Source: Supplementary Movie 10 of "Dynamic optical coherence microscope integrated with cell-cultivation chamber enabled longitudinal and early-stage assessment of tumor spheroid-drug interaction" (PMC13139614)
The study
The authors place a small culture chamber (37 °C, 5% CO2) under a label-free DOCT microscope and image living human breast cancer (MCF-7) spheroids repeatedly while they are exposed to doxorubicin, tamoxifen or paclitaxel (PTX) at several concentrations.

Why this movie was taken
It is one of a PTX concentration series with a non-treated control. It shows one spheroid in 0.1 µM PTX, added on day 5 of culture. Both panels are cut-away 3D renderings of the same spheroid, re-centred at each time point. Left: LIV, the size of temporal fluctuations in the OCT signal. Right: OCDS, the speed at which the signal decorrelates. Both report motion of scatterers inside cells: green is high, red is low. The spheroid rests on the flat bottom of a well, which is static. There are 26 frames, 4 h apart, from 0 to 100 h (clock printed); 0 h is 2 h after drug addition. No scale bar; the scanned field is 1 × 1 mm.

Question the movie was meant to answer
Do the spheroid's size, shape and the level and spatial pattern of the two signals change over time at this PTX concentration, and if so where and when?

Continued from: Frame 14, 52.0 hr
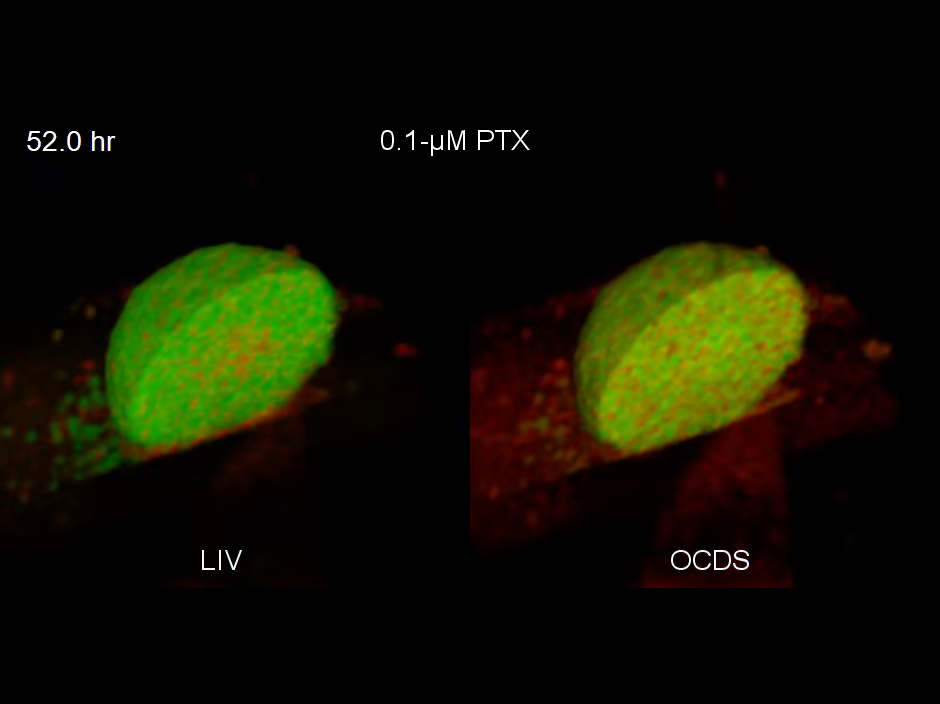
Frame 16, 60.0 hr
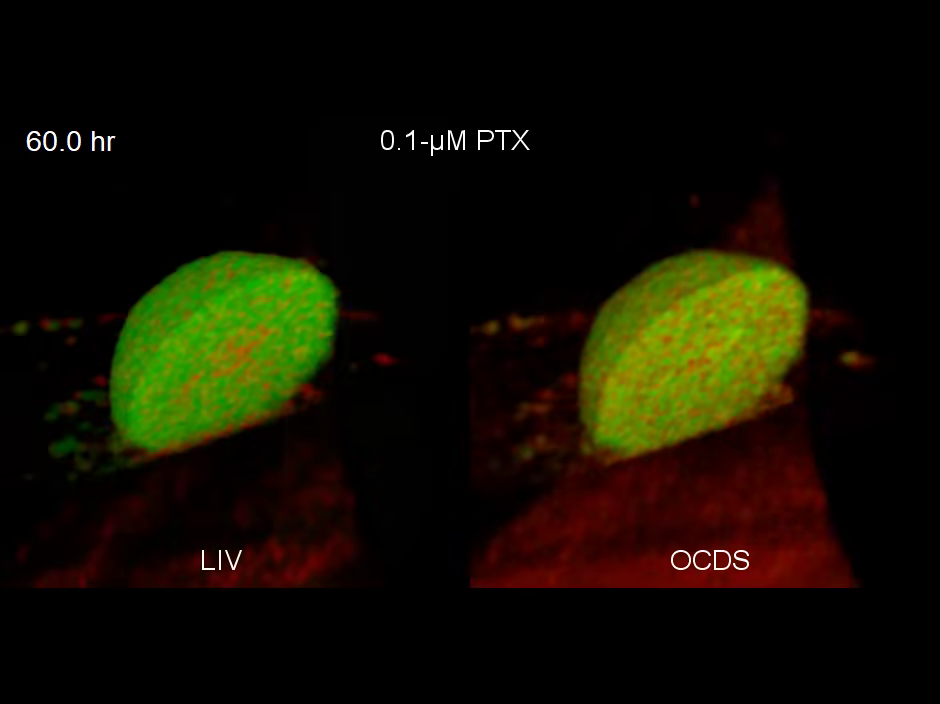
Sixty-two hours into exposure, the cells still hold together and most keep moving internally, but weak motion now reaches further through the interior. Low-LIV spots form a loose band from the centre toward the upper part of the cut face, after being gathered more compactly at 56 h. OCDS is also more coarsely mottled, with small slow spots in the centre. Some inner cells may therefore be losing both the size and the speed of their fluctuations, through poor supply or paclitaxel-disturbed transport; similar scatter reversed after 32 h, so this needs to persist.

The dome is only marginally lower and narrower than at 52 h and keeps about a quarter of extra breadth gained since the start. Enlargement has therefore paused rather than reversed, as expected if fewer cells divide or if division and loss now balance. The smooth outline argues against disintegration.

High-LIV bodies remain beside the foot, dimmer and more spread out than at 52 h but not clearly fewer. They may be shed cells or jiggling debris. The ledge persists.

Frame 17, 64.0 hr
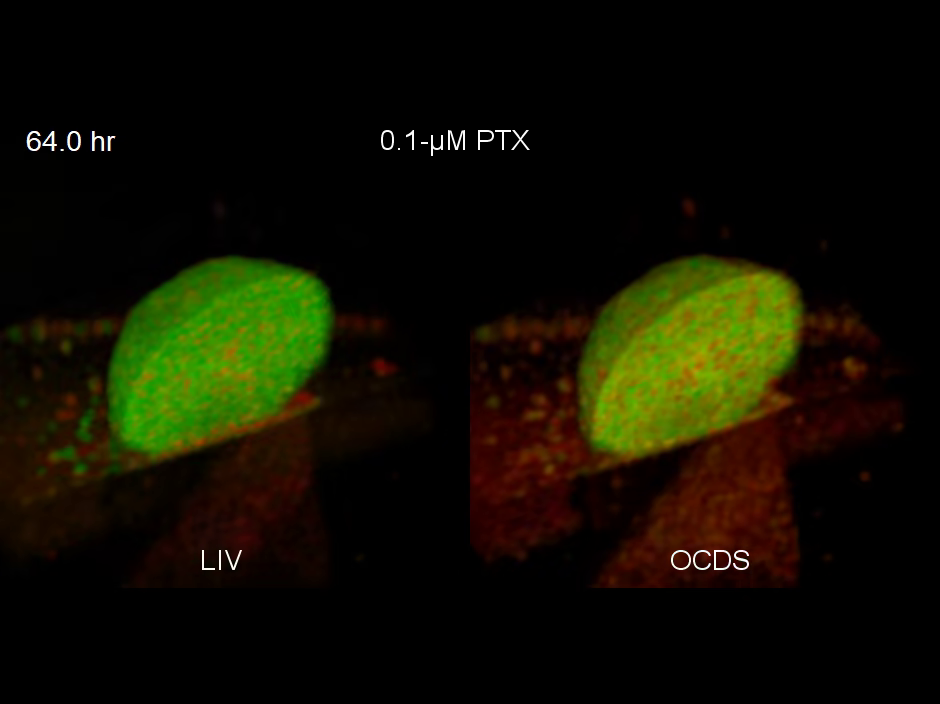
The inner cells have regained some of the fluctuation size they seemed to be losing: the band of low-LIV spots seen at 60 h has thinned to a fine scatter with a small central cluster, while the rim stays high. The wider weakening therefore did not persist, like the one at 32 h. OCDS, by contrast, is now lower in the centre than around it, so core cells may be moving more slowly with fluctuations of nearly normal size. Poor supply or paclitaxel-disturbed transport could do this. Low OCDS need not mean slow, however: in related spheroids, necrotic cores moving too fast for the frame interval also read low (PMC10505213). Even the static floor reads slightly higher in OCDS here, so small differences deserve caution.

The dome is smooth and nearly as large as at 52 h, still over a fifth broader than at the start. Sixty-six hours of drug have brought no breakdown, but enlargement has stalled over the last half day; blocked division could explain this, as could slowing in a crowded spheroid.

High-LIV bodies stand out clearly again beside the foot, more than on the first day, though brighter floor rendering helps them show.

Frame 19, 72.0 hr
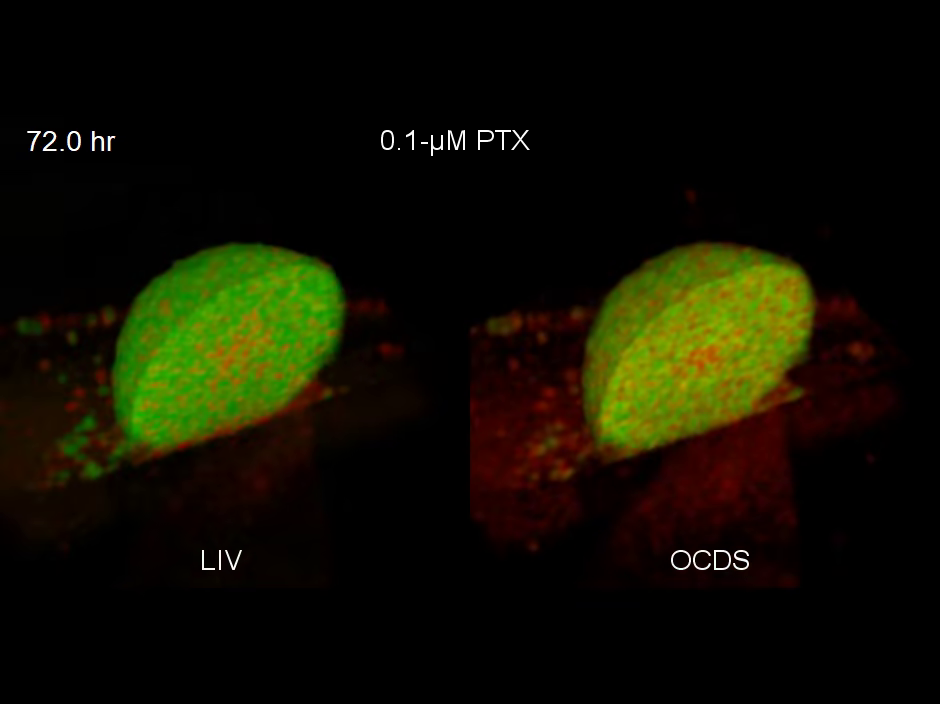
The central cells now show weak fluctuations and low OCDS together. Low-LIV spots have gathered over two successive time points into a broader central cluster, and the central drop in OCDS, slight at 64 and 68 h, has become a compact patch within it by 72 h. The static floor also reads lower in OCDS than at 64 h, but a general offset would not single out the centre. This resembles the core at the start, though the LIV deficit is shallower and more diffuse. Poor supply could be pushing these cells toward quiescence or death; paclitaxel may contribute, but this geometry alone does not implicate it.

A few low-LIV spots dot the uncut surface, so scattered outer cells may be slowing, although most remain active. The smooth dome is slightly larger than at 64 h but only level with its size at 52 h, so enlargement has not clearly resumed. High-LIV bodies cluster more tightly at one side of the foot, possibly loosely attached live cells, without a clear wave of shedding.

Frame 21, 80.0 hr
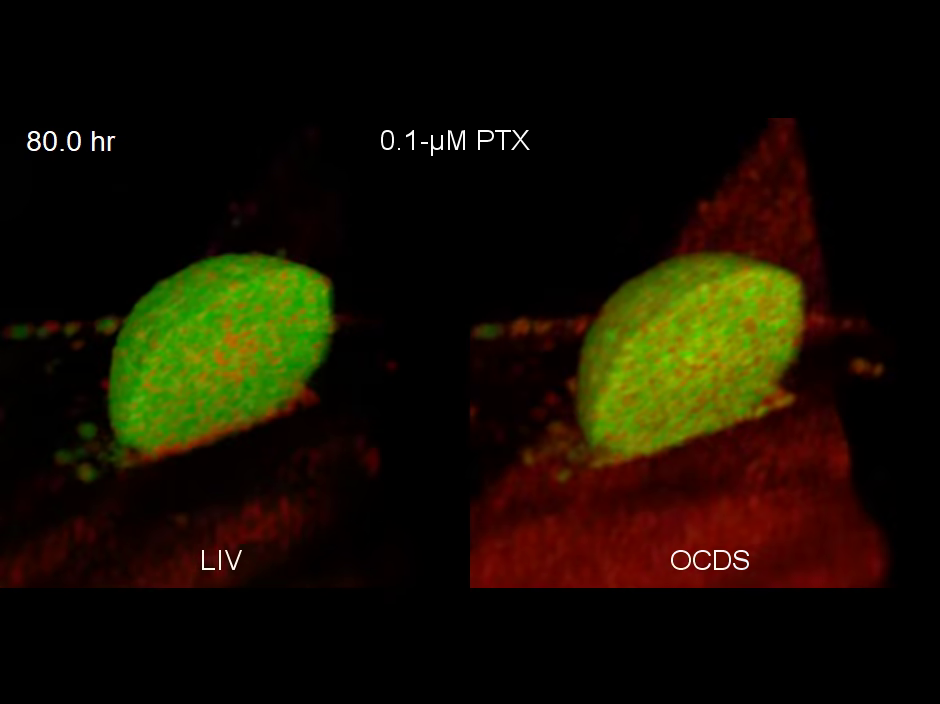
Eighty-two hours into exposure, the core cells have weak motion but their OCDS has recovered. The compact low-OCDS patch stretched into a thin streak by 76 h and is gone by 80 h, when central OCDS is close to that of the surrounding cells, while the low-LIV cluster persists throughout. The slowing I linked at 72 h to a push toward quiescence or death has therefore not progressed. Small fluctuations of ordinary speed fit poorly supplied, living cells, though weak signal could inflate OCDS, and a shifted cut may have missed the slow patch.

The dome is slightly lower and narrower but smooth, undoing the small enlargement at 72 h. Still over a fifth broader than at the start, it has gained nothing net since about 52 h. Early growth followed by a plateau, without collapse, would fit paclitaxel stalling division while few cells are lost, or simple crowding.

The high-LIV bodies beside the foot stayed crowded until 76 h, then thinned to a few rounded ones. They probably drifted off, settled or broke down, although the altered rendering may hide some, so shed cells are not steadily accumulating there.

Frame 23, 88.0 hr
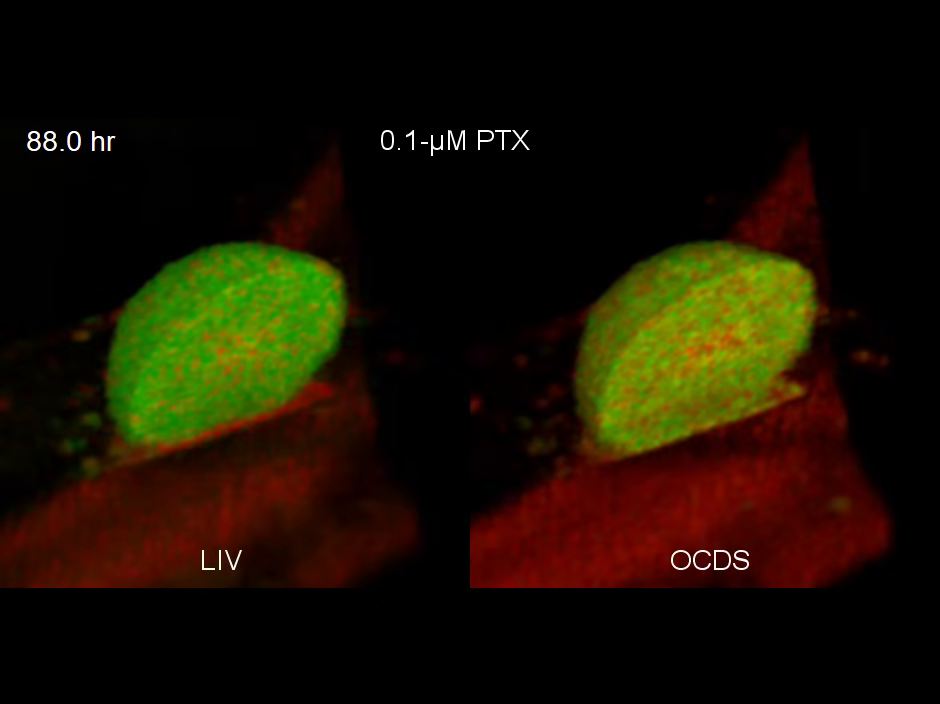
The core cells have dropped in OCDS again: a compact low patch returned at the centre by 84 h and, by 88 h, had broken into a more scattered group of low spots without recovering, since the centre as a whole is slightly lower still. LIV did not fall in step; its central cluster thinned as the patch appeared and is only a loose scatter now. OCDS and fluctuation size therefore vary partly independently, as at 64 h. Core cells may be slowing, or some may be starting to degenerate with motion too fast for OCDS to follow. An untreated spheroid shows the same central drop at these hours, so paclitaxel is not required; poor supply is the simpler explanation.

The dome has become slightly taller and broader over both steps and stays smooth, regaining what it lost at 80 h and little more. Swelling of arrested or multinucleated cells or modest growth would fit.

The bodies beside the foot are sparser and weaker in LIV, so ninety hours of drug have not produced accumulating active shed cells. The ledge persists with low LIV but fairly high OCDS, unlike the static floor, so it probably holds loose cells or debris.

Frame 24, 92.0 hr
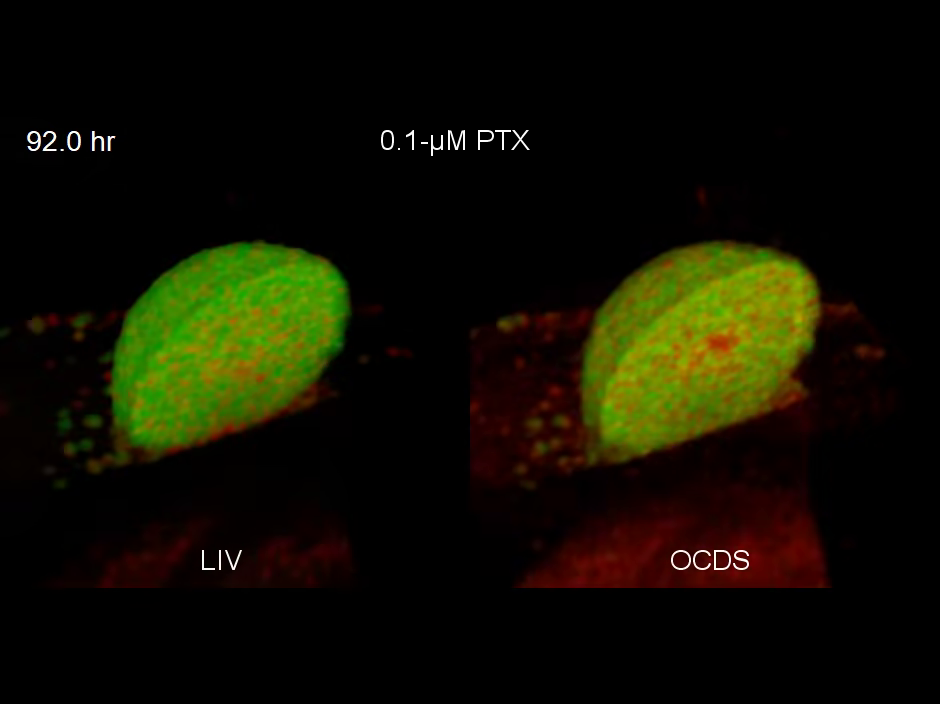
The low-OCDS core has tightened and deepened: the scatter of spots at 88 h has become a compact, sharper central patch, somewhat larger than at 72 or 84 h and with the lowest central OCDS since the start, while the rest of the cut face keeps its higher mottle. LIV no longer marks the same cells. Its low spots have spread through the surrounding cut face, so the core now differs little from its neighbours, and their densest small cluster lies slightly closer to the base than the OCDS patch. Return to the same central place makes a real inner niche likely, probably of poorly supplied, quiescent or dying cells. It is still small, and an untreated spheroid has a similar central patch at this hour, so it cannot be credited to paclitaxel.

The dome is about the same size and smooth, with no collapse or renewed growth.

Discrete bodies, several with high LIV, are again clear beside the foot, so their weakening at 88 h was not lasting; they may be live shed cells or jiggling debris, and the altered floor rendering may exaggerate their return.

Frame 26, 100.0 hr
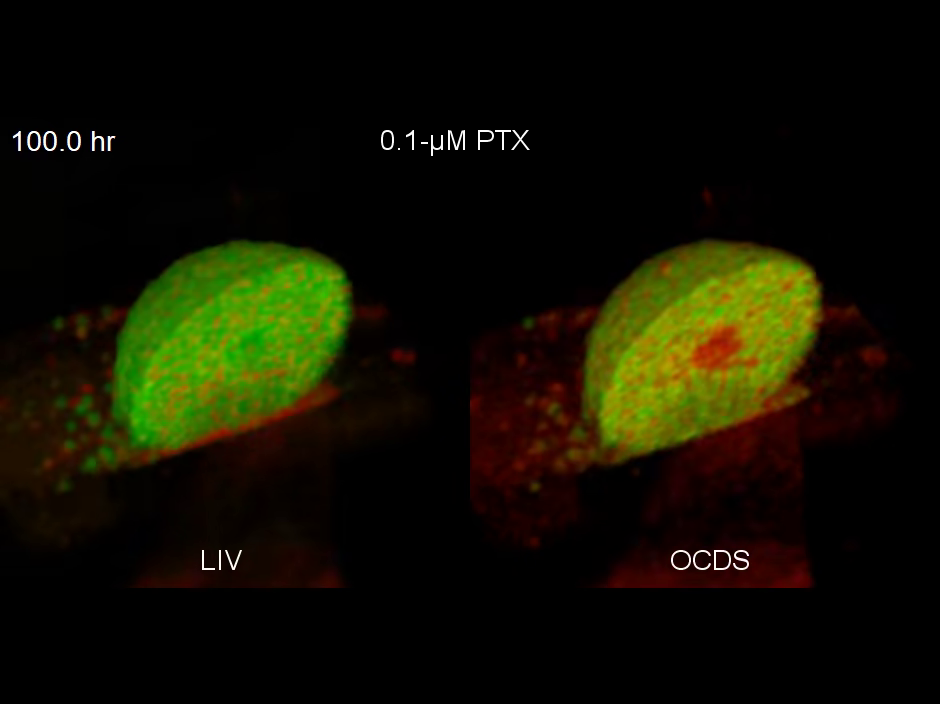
The core's low-OCDS patch has spread: it more than triples in area by 96 h and grows slightly more by 100 h, about four times larger than at the start. LIV does the opposite. The same cells, no longer low at 96 h, now have higher LIV than their neighbours, while low-LIV spots speckle the surrounding cut face.

These core cells therefore fluctuate strongly and are not motionless, but low OCDS does not prove that they are slow. In HT-29 spheroids, cores with high LIV and low OCDS proved to decorrelate faster than the frame interval, which was read as recent necrosis leaking cell contents (PMC10505213). Early death of poorly supplied cells is thus a leading guess; slowed organelle transport is the alternative. An untreated spheroid shows the same high-LIV, low-OCDS core at this hour, so paclitaxel is not needed to explain it.

After 102 hours of drug, the dome remains smooth, with bodies and ledge still at its foot. It is almost a third broader than at the start but has gained only about 4% in outline area since 52 h. Two untreated spheroids gained 13 and 18% over that time, so stalled division may be the drug's clearer mark, though these are single spheroids.

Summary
The spheroid is a cohesive mass of MCF-7 cells whose ATP-dependent internal motion is read as fluctuation size (LIV) and speed (OCDS). Supply from the medium probably leaves central cells poorest. Paclitaxel stabilises microtubules, so it could stall division or disturb transport, but the movie shows neither directly.

At 0 h most cells were active, with a small core low in both signals. Its OCDS deficit vanished by 12–16 h, while its LIV stayed low but became shallower and more diffuse. Central OCDS was modestly raised around 28–36 h. It began to fall at 60–68 h, formed a compact patch at 72 h, recovered briefly at 80 h, then deepened from 84 h and spread at 96–100 h, while LIV there rose above its surroundings. Meanwhile OCDS drifted down across the whole spheroid and low-LIV spots became commoner late. The dome became almost a third broader, mostly by 44–52 h, and never disintegrated.

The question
The movie answers the descriptive question. Breadth rose about 23% by 44 h and 31% by 100 h; outline area rose about 35% and 51%, assuming equal rendering scale, which the similar floor extent supports. The dome became somewhat more elongated but stayed smooth. LIV remained high and OCDS intermediate, without collapse; OCDS nevertheless declined gradually. The pattern changed most at the centre: low in both signals at 0 h, low mainly in LIV at 24–56 h, low in both at 72 h, then high in LIV and low in OCDS at 100 h.

The untreated spheroid shows the same late core and a comparable or larger OCDS decline, so neither identifies a drug effect. It grew more: about 85% in outline area, and 68% in a second untreated spheroid. After 52 h the treated one gained 4%, against 18 and 13%. A spheroid in 1 µM paclitaxel became bumpy and lost more LIV, which 0.1 µM did not cause here. In earlier work, 0.1 µM MCF-7 spheroids enlarged only slightly and stayed smaller than controls (PMC10858208). Restricted growth is thus the likeliest drug effect, but replicates are needed.

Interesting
1. By 100 h core cells combine high LIV with low OCDS. They may be slow, or so fast that OCDS misses them, as proposed for recently necrotic cores (PMC10505213). I am confident that the signals separate and that untreated cells do this too, but not of the cause. Faster OCT sampling of the core, with viability and hypoxia staining of matched sections, would test this; caspase-3 is uninformative in MCF-7.

2. Enlargement nearly stops after about 52 h, while untreated spheroids continue. Stalled division, balanced loss or flattening could explain it. I am moderately confident in the slowing and unsure of the mechanism. Full-volume segmentation, EdU, phospho-histone H3 and nuclear counts in replicates would separate these.

3. High-LIV bodies recur beside the foot, most visibly around 64–76 h and at 96–100 h, and a low-LIV ledge with fairly high OCDS persists. These may be live shed cells, debris or spreading cells. Their presence is clear, but their numbers vary with how brightly the floor is rendered, and any link to paclitaxel is uncertain. Membrane and viability dyes, tracking between time points, and collecting and replating the bodies would tell.

